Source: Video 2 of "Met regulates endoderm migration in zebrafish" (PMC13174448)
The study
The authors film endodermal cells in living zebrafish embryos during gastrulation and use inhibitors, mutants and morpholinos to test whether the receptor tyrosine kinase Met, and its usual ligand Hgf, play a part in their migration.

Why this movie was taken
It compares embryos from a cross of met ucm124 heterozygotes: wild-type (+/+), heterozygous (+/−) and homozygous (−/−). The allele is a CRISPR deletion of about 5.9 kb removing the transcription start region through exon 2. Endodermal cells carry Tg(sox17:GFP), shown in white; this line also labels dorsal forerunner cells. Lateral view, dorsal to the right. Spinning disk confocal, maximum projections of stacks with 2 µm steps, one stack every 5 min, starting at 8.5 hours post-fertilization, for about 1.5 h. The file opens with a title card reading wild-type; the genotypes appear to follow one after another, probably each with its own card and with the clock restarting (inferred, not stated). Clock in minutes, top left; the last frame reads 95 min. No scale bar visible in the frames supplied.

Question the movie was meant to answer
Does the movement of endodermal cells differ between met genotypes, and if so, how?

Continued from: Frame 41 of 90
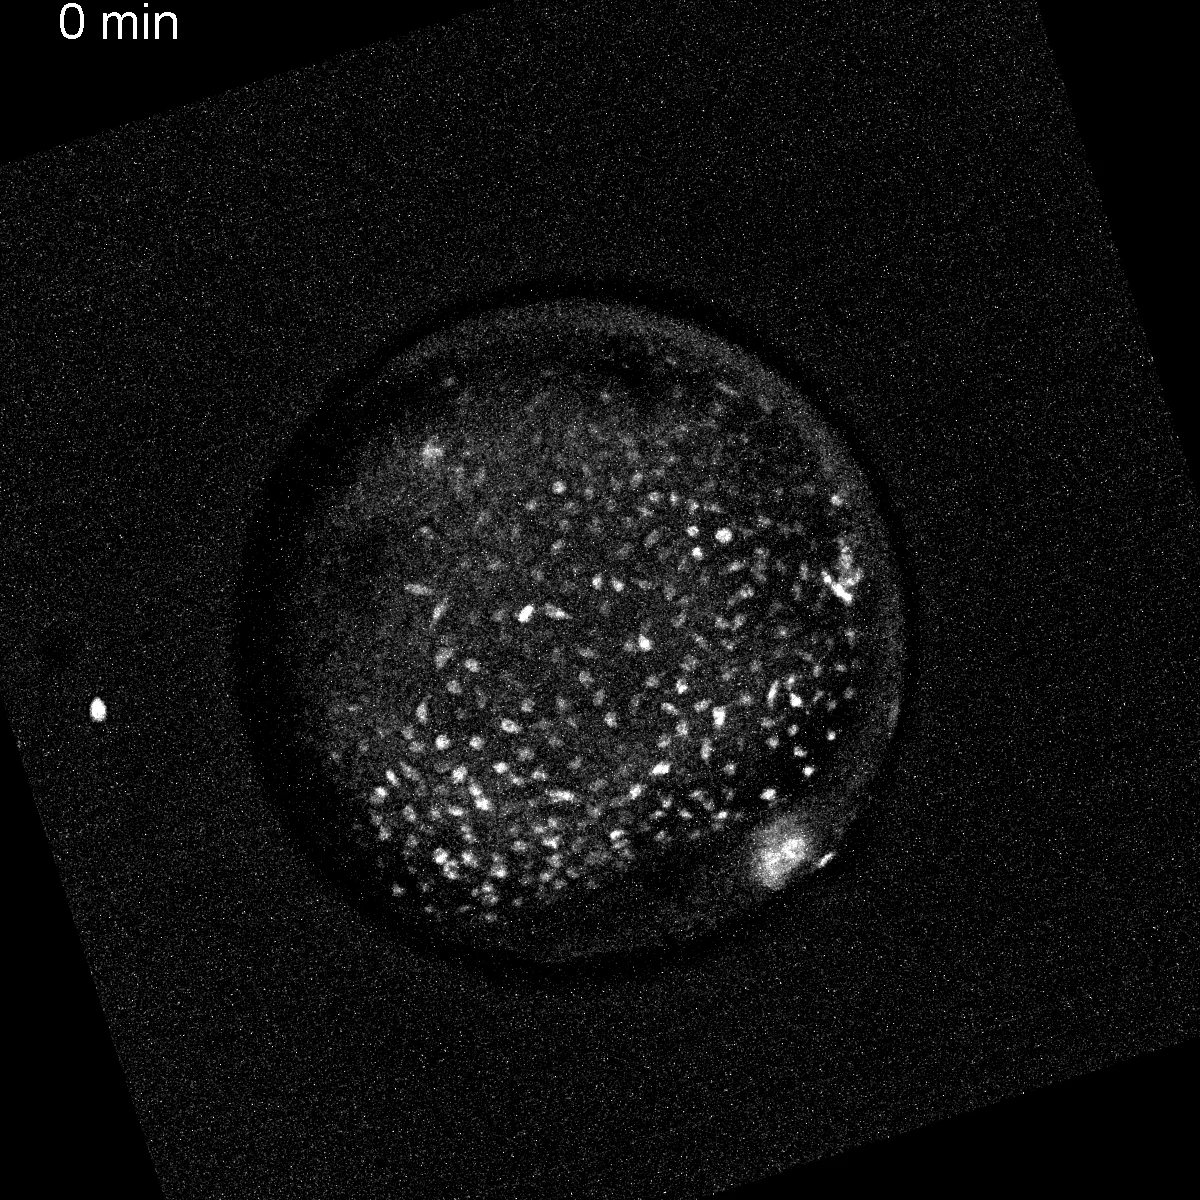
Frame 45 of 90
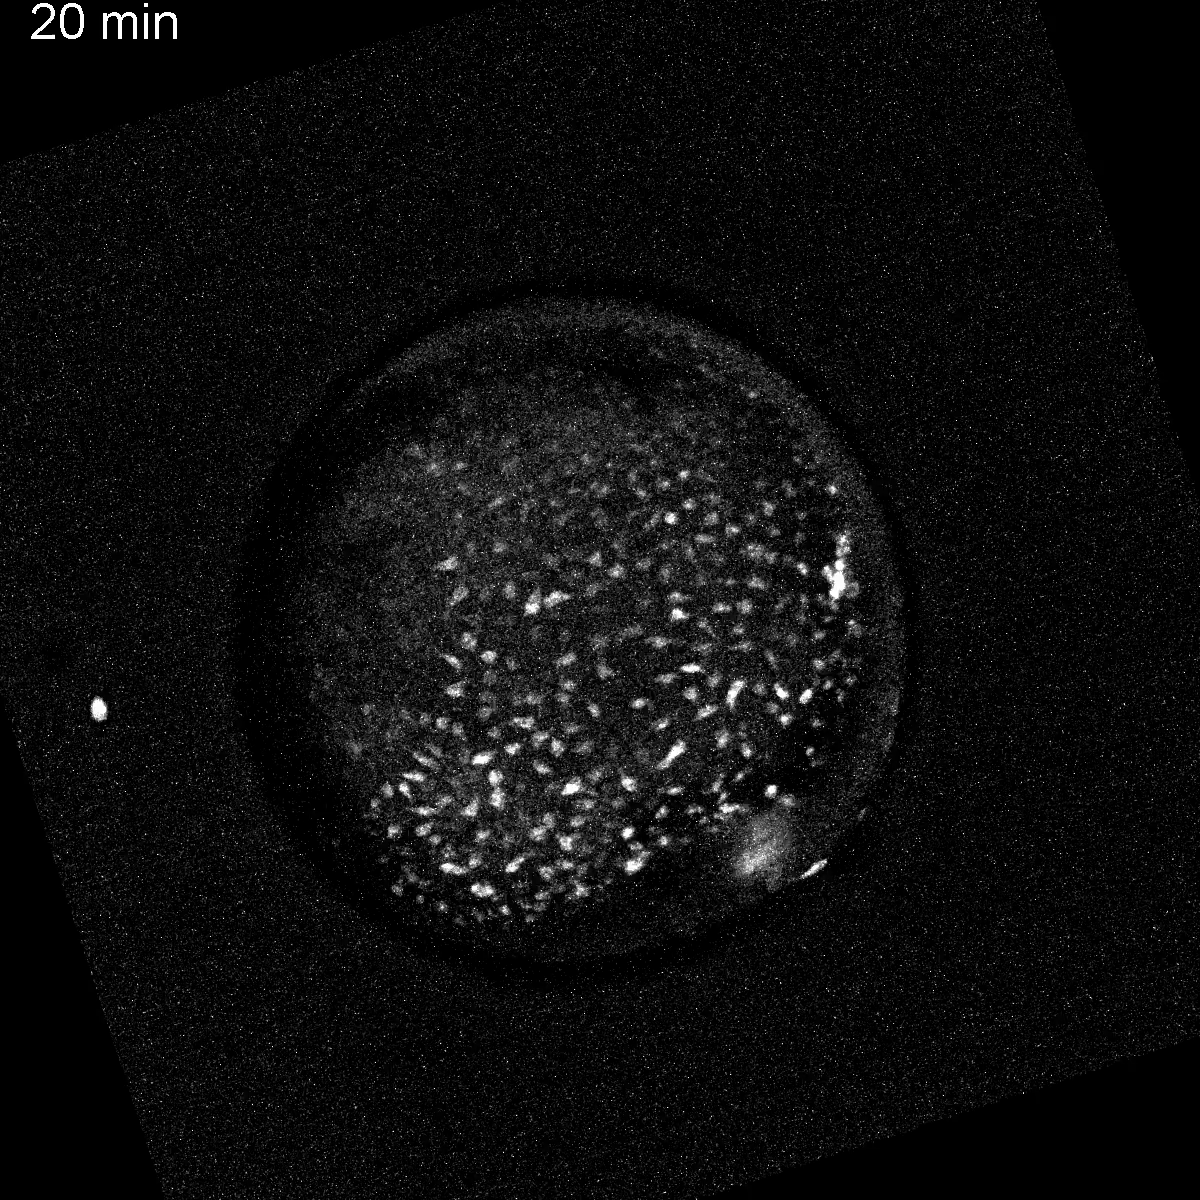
Endoderm with one working met copy begins converging slowly. Over the first 20 min the mid-lateral edge cells move dorsally and partly animalward at about 0.8% of the embryo diameter per 5 min, a little over half the wild-type edge's pace in the same interval (about 1.4%). Their paths also wander more, though weak signal adds some jitter. Earlier work places the switch from random-walk-like to directed migration near this stage [PMC13344959], so this embryo is probably closer to that switch; reduced Met could look the same, and one embryo cannot separate the two. The ventrolateral tip stays populated and the dorsal side stays put.

Cells do not move in lockstep: a bright pair just dorsal to the edge barely advances, so edge cells close in on it. Individual protrusive motility could cause this, or these cells may simply be starting later. More dorsal and lateral cells are now elongated, many roughly along the dorsoventral axis, perhaps as they polarise toward the midline.

One bright round dorsolateral cell divides: by 10 min it is a close pair, and the likely daughters separate by 15 min. The presumed forerunner cluster dims and shifts slightly, probably leaving the imaged depth, as in wild-type.

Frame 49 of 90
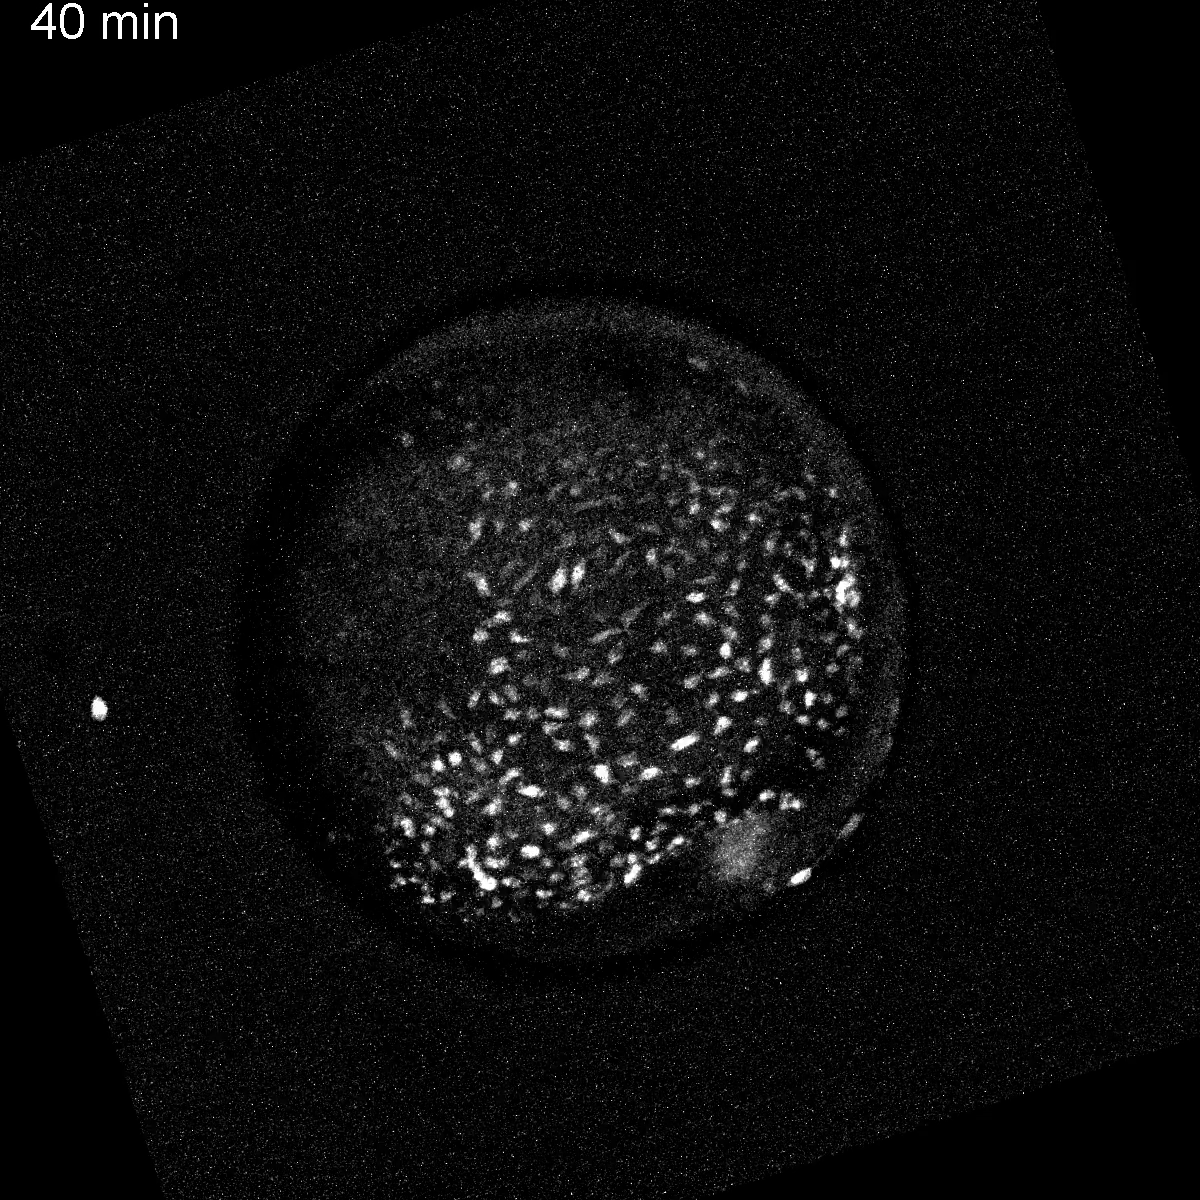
With one working met copy, the endoderm speeds up: over these 20 min the mid-lateral edge cells reach about 1.3% of the embryo diameter per 5 min, dorsally and somewhat animalward, close to the wild-type pace, and their paths straighten. Directed migration has probably taken over from the slower, more wandering start. The bright pair just inside the edge now travels about as far and in the same direction, holding its spacing. Shared guidance, carriage by unlabelled mesoderm, or both could explain this matched motion.

The cells still show signs of their own motility. One edge straggler stretches a long, faint process animalward at about 25–35 min, then looks compact again by 40 min, probably a protrusion retracting, though an overlapping cell is possible.

Cells at the ventrolateral tip move at well under half the edge's pace and stay crowded, as in wild-type. A bright cell there rounds up by 30 min, probably entering mitosis. Half the met dosage thus sustains convergence here.

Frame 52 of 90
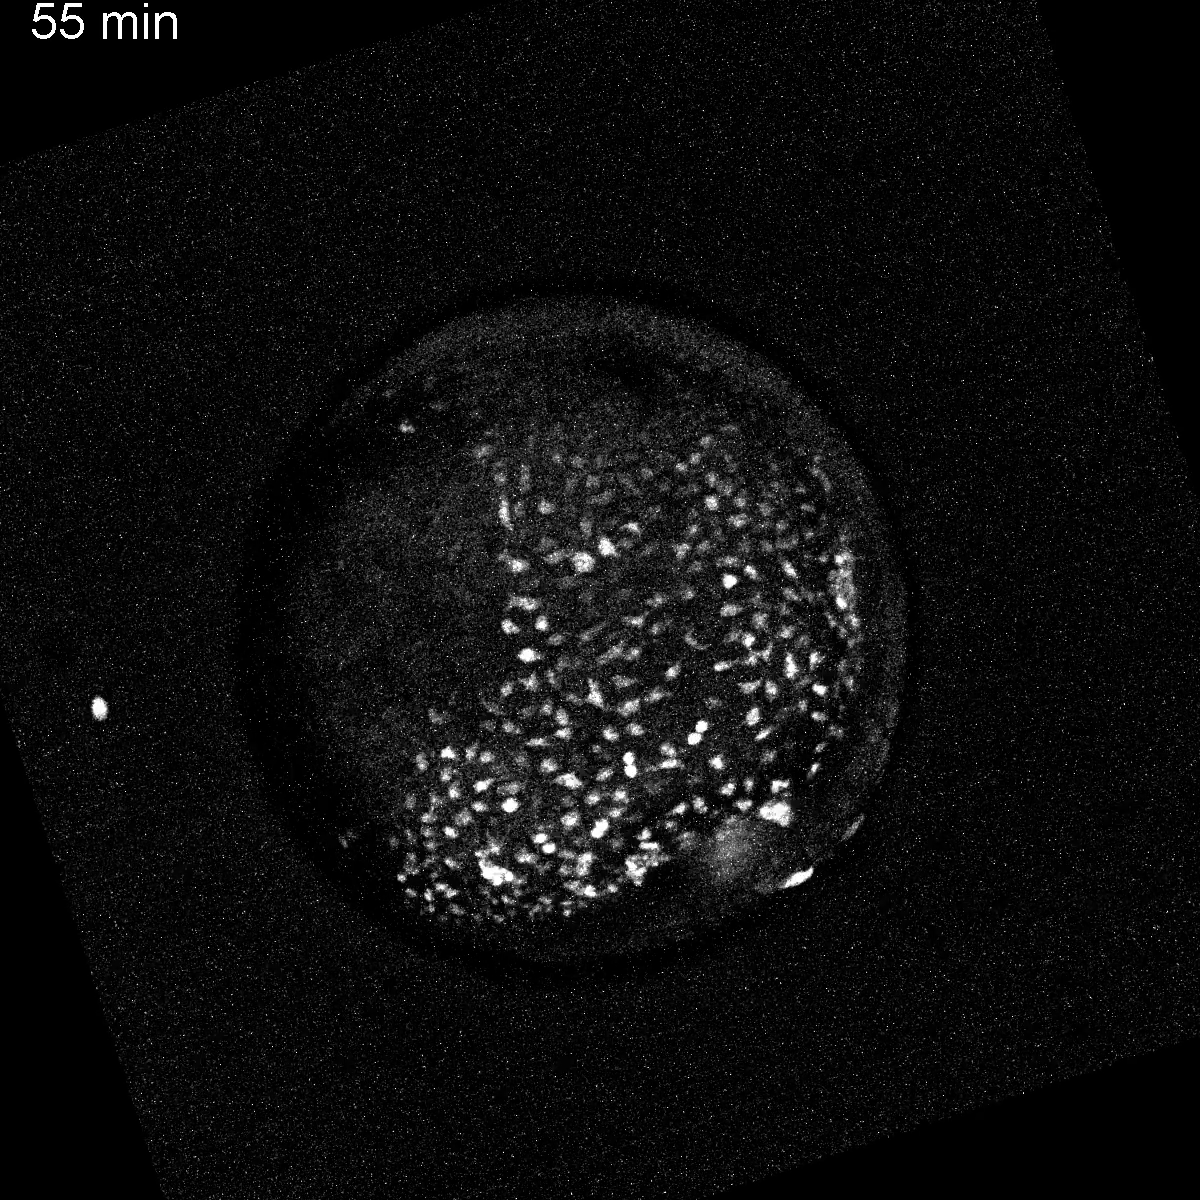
Endoderm with one working met copy converges faster still: the mid-lateral edge now moves about 1.7% of the embryo diameter per 5 min, roughly twice its opening pace, and the bright pair inside it covers a similar distance dorsally and animalward. Cells at the crowded ventrolateral tip also move dorsally, at nearly half that pace, while the tip itself stays populated. As in wild-type, the cells closest to the dorsal margin appear to bunch into a bright clump, possibly forerunners.

At least three cells divide. Two dorsolateral neighbours round up by 45–50 min and are tight pairs by 55 min; a ventrolateral cell becomes a pair by 50 min. Their brightening probably reflects rounding, which stacks more GFP along the imaging depth, rather than stronger sox17 expression.

The more lateral of the two neighbours keeps moving dorsally while round, at roughly four-fifths of the edge's pace. Mitotic rounding normally withdraws most protrusions, so this favours some carriage by surrounding mesoderm, though one cell is thin evidence. The other neighbour moves less. Half the met dosage prevents neither division nor continued convergence here.

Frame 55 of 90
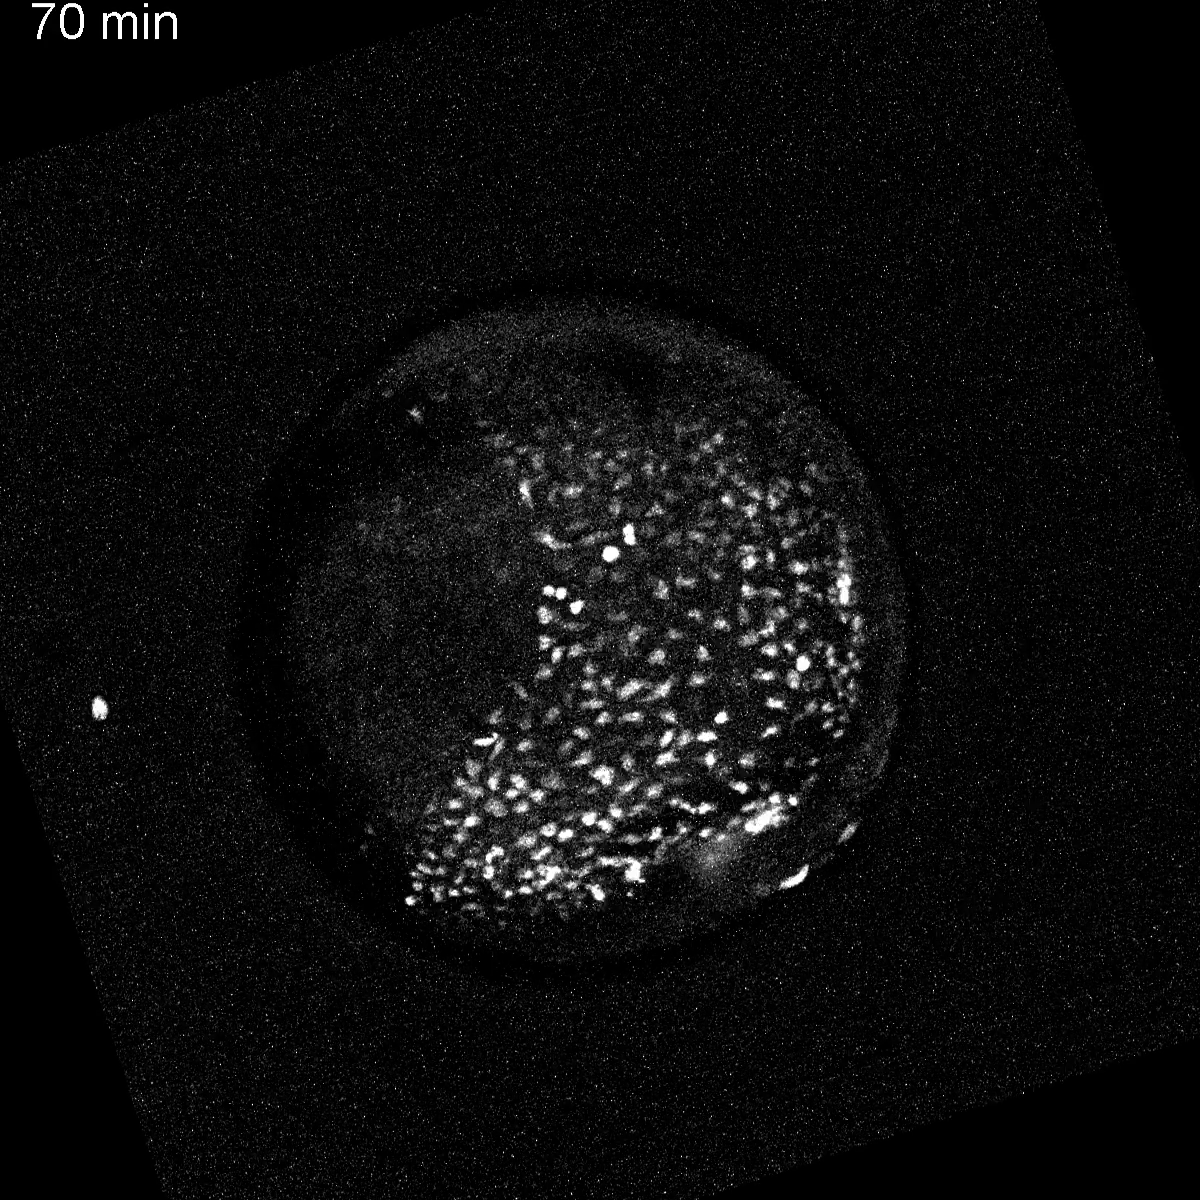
Endoderm with one working met copy converges at its fastest so far while a cluster of its edge cells divides. The mid-lateral edge advances dorsally and slightly animalward by nearly 2% of the embryo diameter per 5 min, at least as fast as the wild-type edge, deepening its concave border. Cells at the crowded ventral tip move at roughly a third to a half of that pace.

The bright pair inside the edge rounds fully by 65 min, and one member has split by 70 min. These may be sister cells cycling nearly together. At the edge, a third cell is round at 60 min and paired by 65 min; a neighbour goes from elongated at 60 min to round at 65 min and paired at 70 min.

The rounded pair moves dorsally at roughly three-quarters of the edge's pace, but neighbours at the same depth in the band are also slower than the edge, and the pair keeps nearly 90% of their pace. Rounding therefore costs these cells little speed, which supports substantial carriage, probably by mesoderm. Nearer the dorsal margin, the earlier daughters have separated, and the bright clump, possibly forerunners, lengthens along the margin. Convergence remains sustained at half dosage in this embryo.

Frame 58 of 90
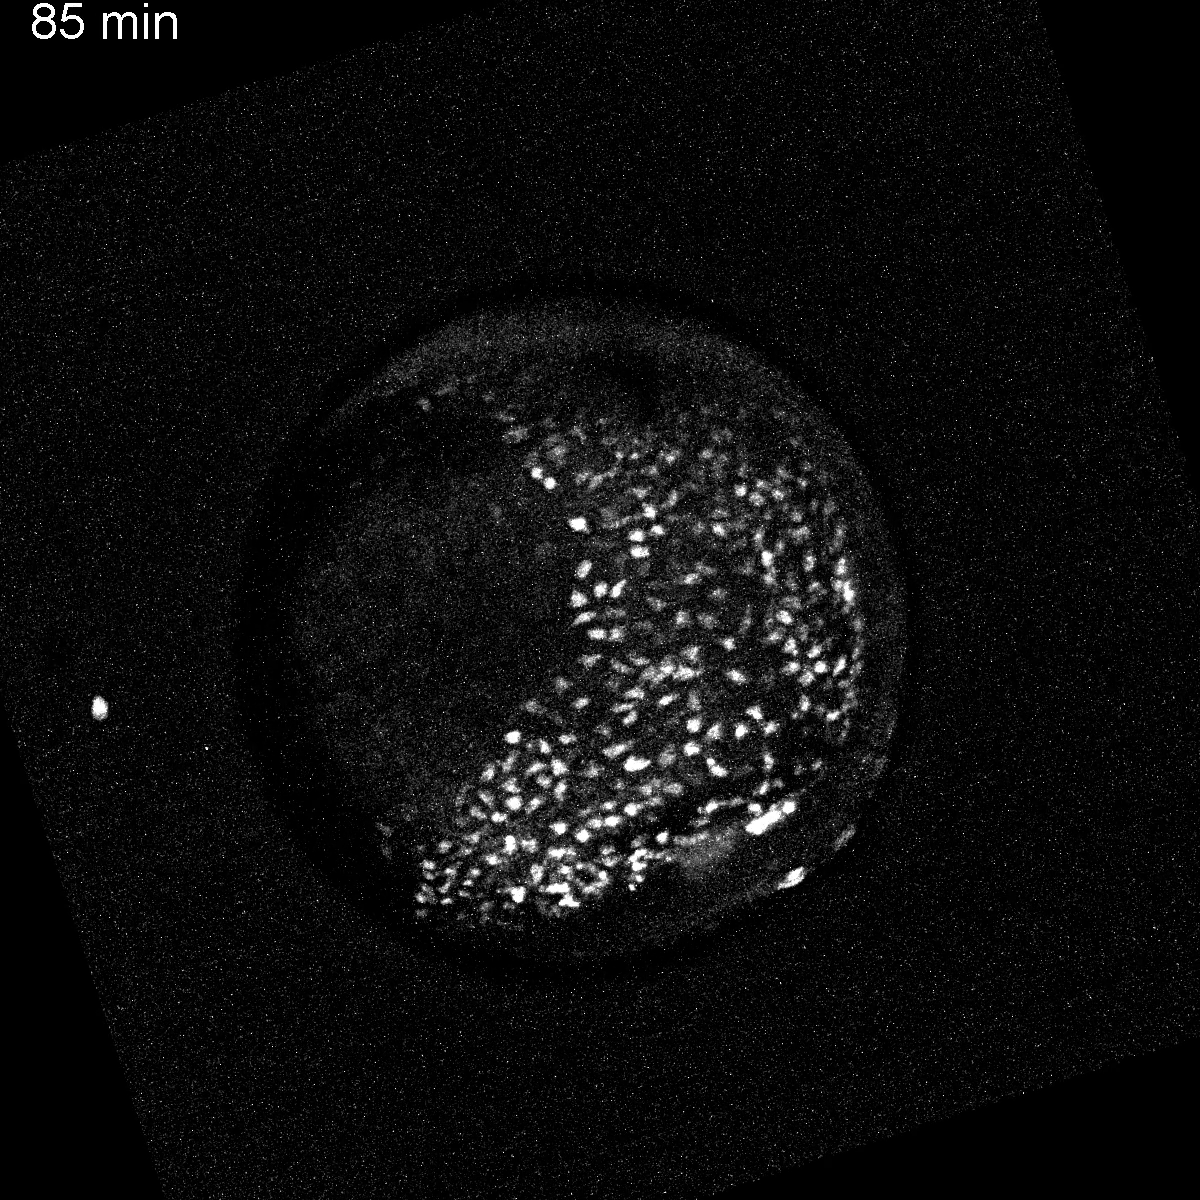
Endoderm with one working met copy is still converging at 85 min with no obvious slowing. The mid-lateral edge again moves dorsally and slightly animalward, deepening the concave border, while the cells of the ventral tip move at about a third of that pace.

The second member of the bright pair divides by 75 min, leaving four probable daughters that travel as a loose cluster. They cover about two-thirds of the edge's distance, even after they stop looking round, and about nine-tenths of the distance of neighbours at the same depth. Speed therefore falls off toward the dorsal side whether or not a cell is dividing. Such a gradient would compress the band as the edge catches up, as mesoderm does in lateral convergence.

Edge cells keep dividing: an animal-most one goes from elongated to round by 75 min and is paired by 85 min, still drifting dorsally while round. A mid-lateral straggler, thin and stretched at 80 min, is compact and bright by 85 min, perhaps entering mitosis. The marginal clump, possibly forerunners, tightens.

